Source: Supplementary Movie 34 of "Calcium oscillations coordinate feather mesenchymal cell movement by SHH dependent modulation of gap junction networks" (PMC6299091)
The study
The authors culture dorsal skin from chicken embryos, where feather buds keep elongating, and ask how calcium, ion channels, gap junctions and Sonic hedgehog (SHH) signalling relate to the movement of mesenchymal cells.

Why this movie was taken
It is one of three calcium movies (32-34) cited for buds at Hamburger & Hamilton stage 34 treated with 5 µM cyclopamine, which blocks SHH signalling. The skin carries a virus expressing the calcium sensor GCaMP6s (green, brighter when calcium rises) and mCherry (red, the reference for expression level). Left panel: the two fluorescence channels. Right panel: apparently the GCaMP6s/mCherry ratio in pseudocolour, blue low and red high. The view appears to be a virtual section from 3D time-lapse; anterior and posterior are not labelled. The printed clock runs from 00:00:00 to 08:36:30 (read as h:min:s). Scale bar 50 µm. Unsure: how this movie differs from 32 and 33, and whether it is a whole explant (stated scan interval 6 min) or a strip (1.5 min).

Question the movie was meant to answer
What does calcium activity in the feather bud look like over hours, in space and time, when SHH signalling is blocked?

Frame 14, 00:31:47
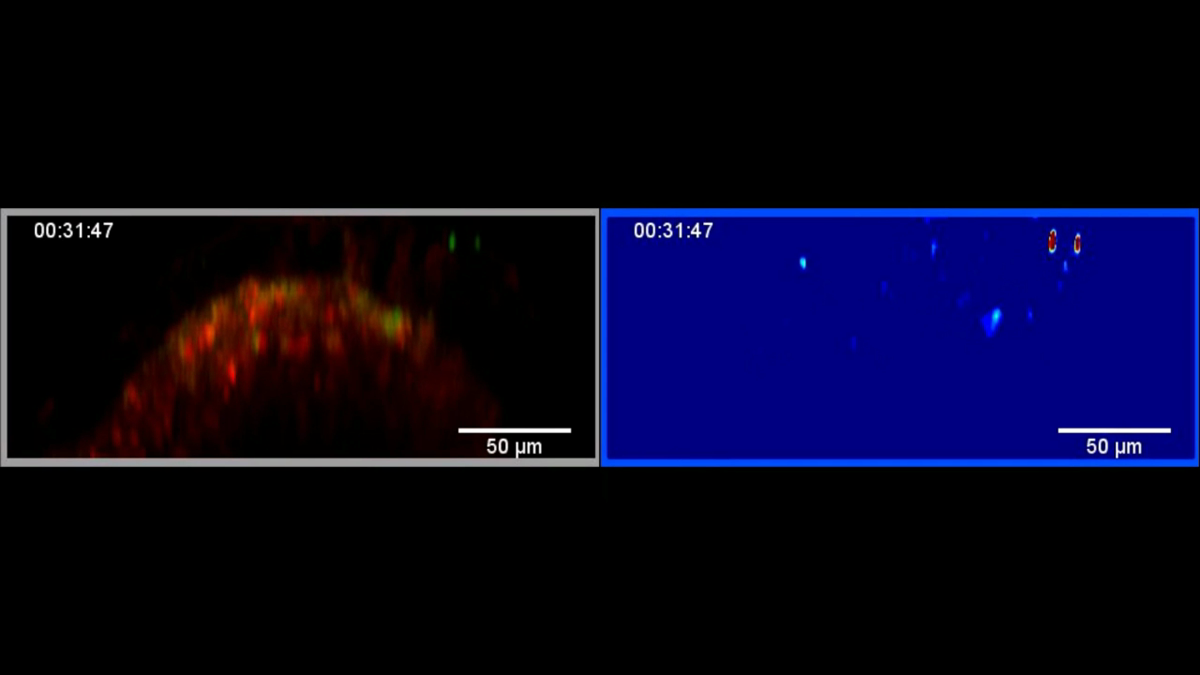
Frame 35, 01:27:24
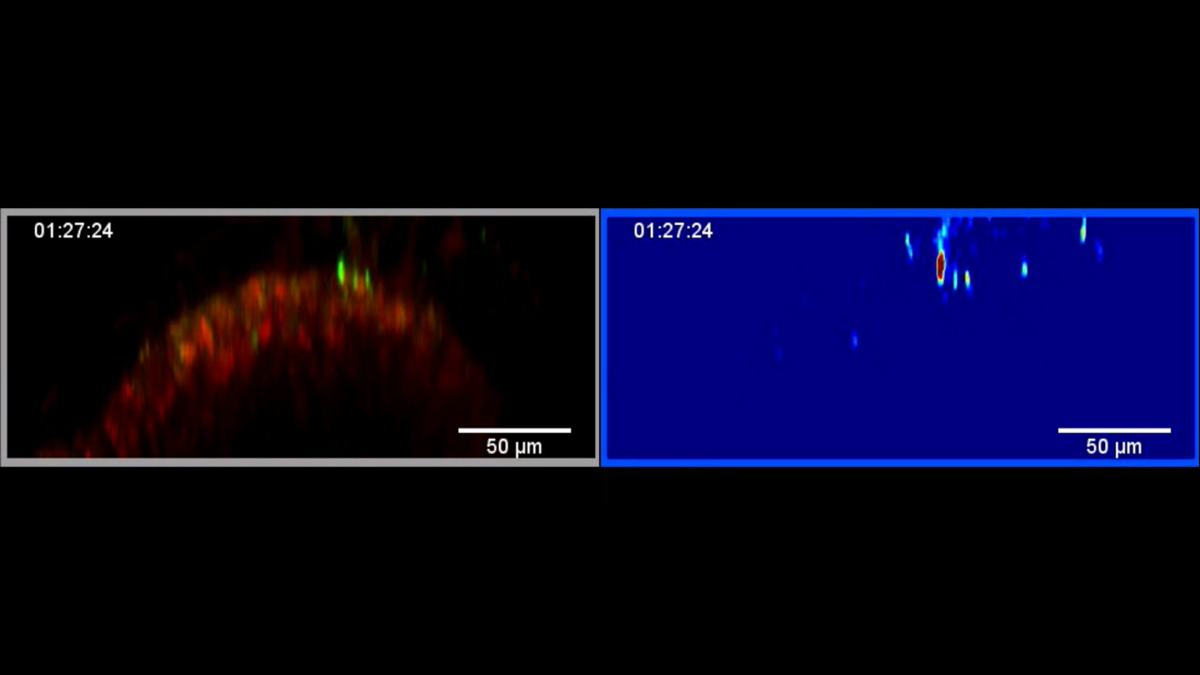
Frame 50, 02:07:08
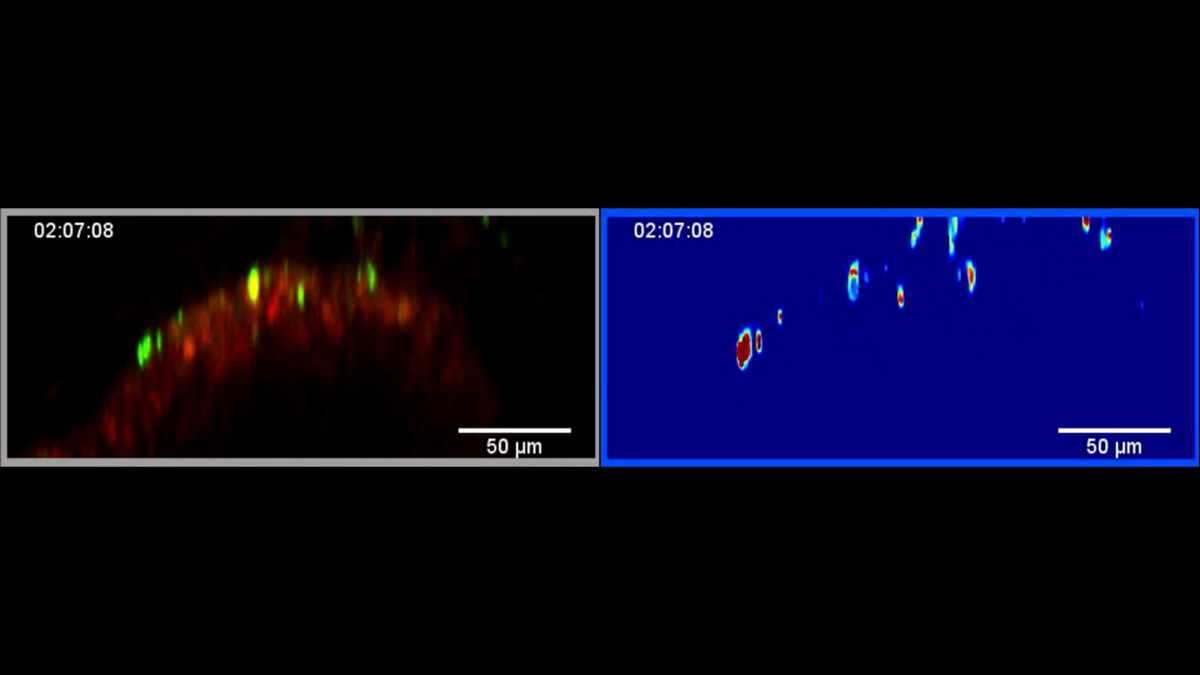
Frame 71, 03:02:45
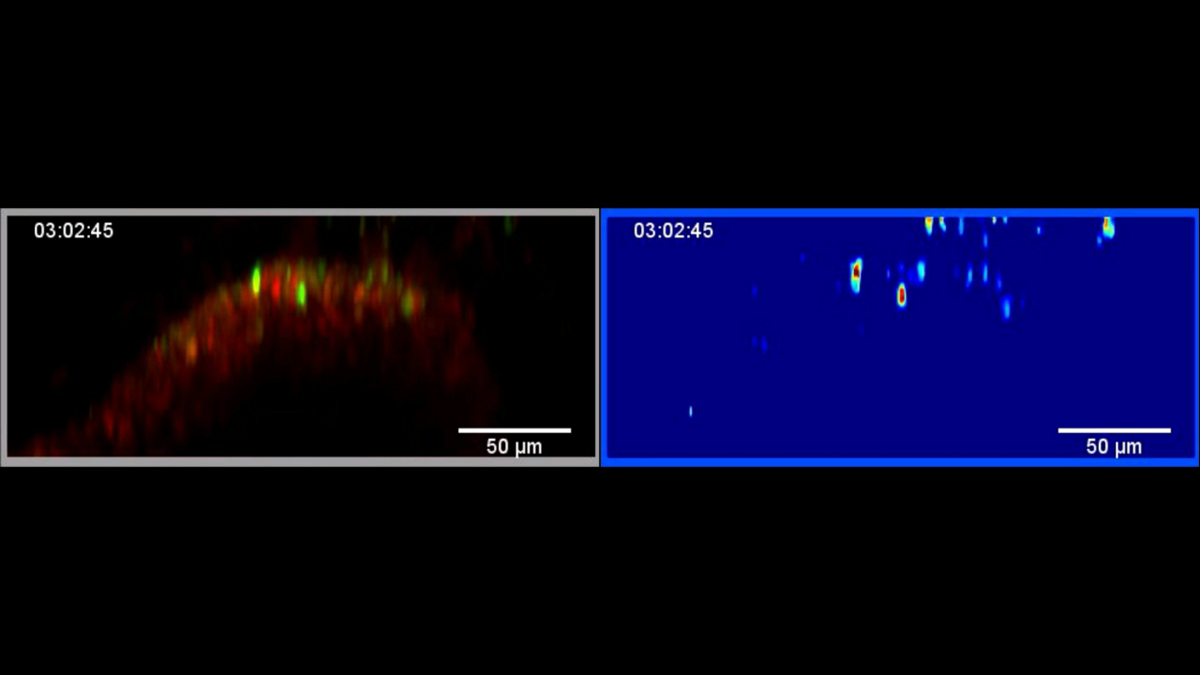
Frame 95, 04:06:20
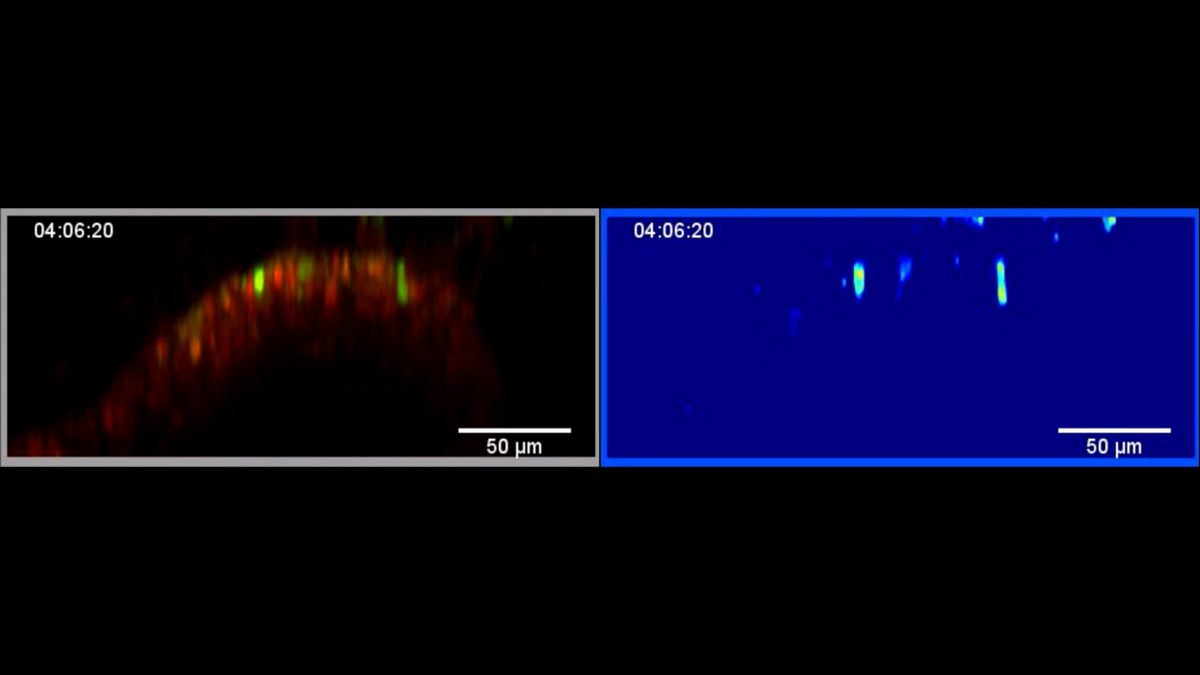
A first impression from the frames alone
A low-calcium, mCherry-rich cell climbs radially past a calcium-high neighbour that barely moves. Seen: followed through the close-ups, this cell starts about 25-30 µm below the surface. From roughly 01:00 to 04:22 it rises about 20-25 µm, judged from the scale bar, until it is level with or just above the long-lived calcium-high shoulder cell. From its appearance at 01:35 the shoulder cell moves outward by only about 5 µm, so whole-bud drift cannot account for all of the climb. The climb stops after about 04:22 and the cell then settles back slightly. Its ratio stays near the floor throughout. Inference: the cell may be intercalating radially, moving as a mesenchymal cell, or shifting its cell body or nucleus within a stratified layer. It would then be a moving cell with no detectable calcium rise beside a calcium-high cell that stays put. The notes used this cell only as a low-calcium reference.

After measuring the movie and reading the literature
One feather bud cell climbs past its neighbours
In a chick feather bud with hedgehog signalling blocked, one deep cell (1 of 1 followed closely) rose about 28 µm in 3.5 hours, more than the tissue surface above it and with no sustained calcium rise seen, a single example of an upward cell flow the paper had already measured.

Not testable here: whether this cell crawls actively, what type it is, how depth affects its calcium signal, and how matched cells behave in untreated buds. What follows is one cell in one bud.

Feather buds lengthen largely by mesenchymal rearrangement. The paper argues that slow, shared calcium oscillations steer this and that cyclopamine breaks the sharing. The reader noticed a red, calcium-dim cell climbing past a calcium-bright neighbour.

The climb is real. From 56 to 262 min the cell rose 27.7 µm, fastest at 95-143 min. The tissue top above it rose about 10 µm, so about 17 µm is relative to the surface. Later settling is shared with the tissue.

Is it one cell? In Movie 33, the XY section of the same bud, one round red cell matches the predicted x within a pixel from 48 to 127 min and fades from the slab at 103-127 min, as XZ shows it rising. Beyond that, identity rests on XZ alone.

Is it more than tissue motion? An unguided tracker gave 29 µm for this cell and at most 15.6 µm for 19 other consistent seeds. Against this, deep seeds were weak, the lower edge of the labelled layer rose 16 µm, other deep bands rose, by eye comparably on the right, and the nearest XY neighbour dimmed by a third. I put a cell moving through its tissue at about 60% and differential swelling at about 25%.

Raw green/red was 0.02-0.08 during the fastest climb, under the 0.6 display floor, and 0.1-0.34 near the surface. Depth loss may explain some of that, and scans 8 min apart miss short transients. Only 'no sustained rise seen' is safe. The shoulder cell is a poor contrast: it was already shallow, and the surface over it rose only about 2 µm.

Movement itself is known. The paper reports that 430 tracked cyclopamine mesenchymal cells on average rise, stop and dip, with mean displacement 20 µm. Movie 35 shows it in another bud, where a 28 µm rise sits near the 95th percentile of 37 partial tracks. Later papers describe upward dermal flow and fast or post-division runs.

What is left as new is the pairing of a cell's climb with its own calcium signal, which a reviewer requested and the authors called impractical. It shows the mosaic mCherry can serve for tracking at least one cell. It establishes no relation between calcium and motion.

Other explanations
1. Differential tissue swelling or stretch as the main cause: about 25%. For: lower edge rises 16 µm against 10 µm at the top, deep bands elsewhere rise. Against: 19 other seeds rose at most 15.6 µm; bright red XY cells at similar x stayed (y 381 and 270 steady), though the nearest, at y 308, dimmed by about a third (126 to 86) and may be rising slowly.
2. Different cells entering the section in turn: about 5%. Against: matched cell in XY. The handover after ~127 min rests on an unbroken blob in XZ.
3. Rigid whole-bud drift alone: under 5%. It explains about a third of the rise and all the later settling.
4. Nuclear or cell-body shift in an epithelium: about 5%. The displacement is large for this; no marker excludes it.
Separate question of trigger: a ~3 h run after division (PMC10553821), about 10%. Duration fits; the cell was already single from 0 min and earlier division is untestable.
Low calcium as optical depth loss or display clipping: open. G/R rises severalfold as the cell surfaces; no depth-matched control was made.
Shoulder cell stays put because its calcium is high: not supported (local surface rose only about 2 µm).

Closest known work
Nearest, opened: PMC6299091 (source). Same: upward-then-settling mesenchymal motion under cyclopamine. Differs: separate nuclear movies, no calcium in tracked cells.
PMC13226717 (opened, passages): dermal cells switch to vertical upward movement during bud protrusion; under 7% divide. Differs: normal skin, no single-cell calcium in passages read.
PMC10553821 (opened, passages): embryonic skin mesenchyme mostly slow, rare fast cells, ~180 min runs after division. Differs: no bud elongation under cyclopamine, no calcium in passages read.
Search hits, not opened: PMC6383868, PMC6107334, PMC12136001.
Left as new: only the pairing, in 1 cell, of a tracked climb with its own low GCaMP signal.

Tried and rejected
A first peak tracker jumped from the target to a surface cell before 100 min; replaced. A template tracker sat slightly below the cell; replaced by waypoint-guided centroids, checked by an unguided tracker. Locating the XZ plane by row correlation failed because the scale bar dominated; replaced by direct cell matching. Movie 35 sphere linking broke most tracks (61 of 952 long enough, 37 starting early), so it is a rough, projected reference. Kymographs of Movies 21, 24, 27 were inspected, not quantified. Withdrawn on rechecking: that the shoulder cell lagged a strongly rising surface; the surface over it rose only about 2 µm.

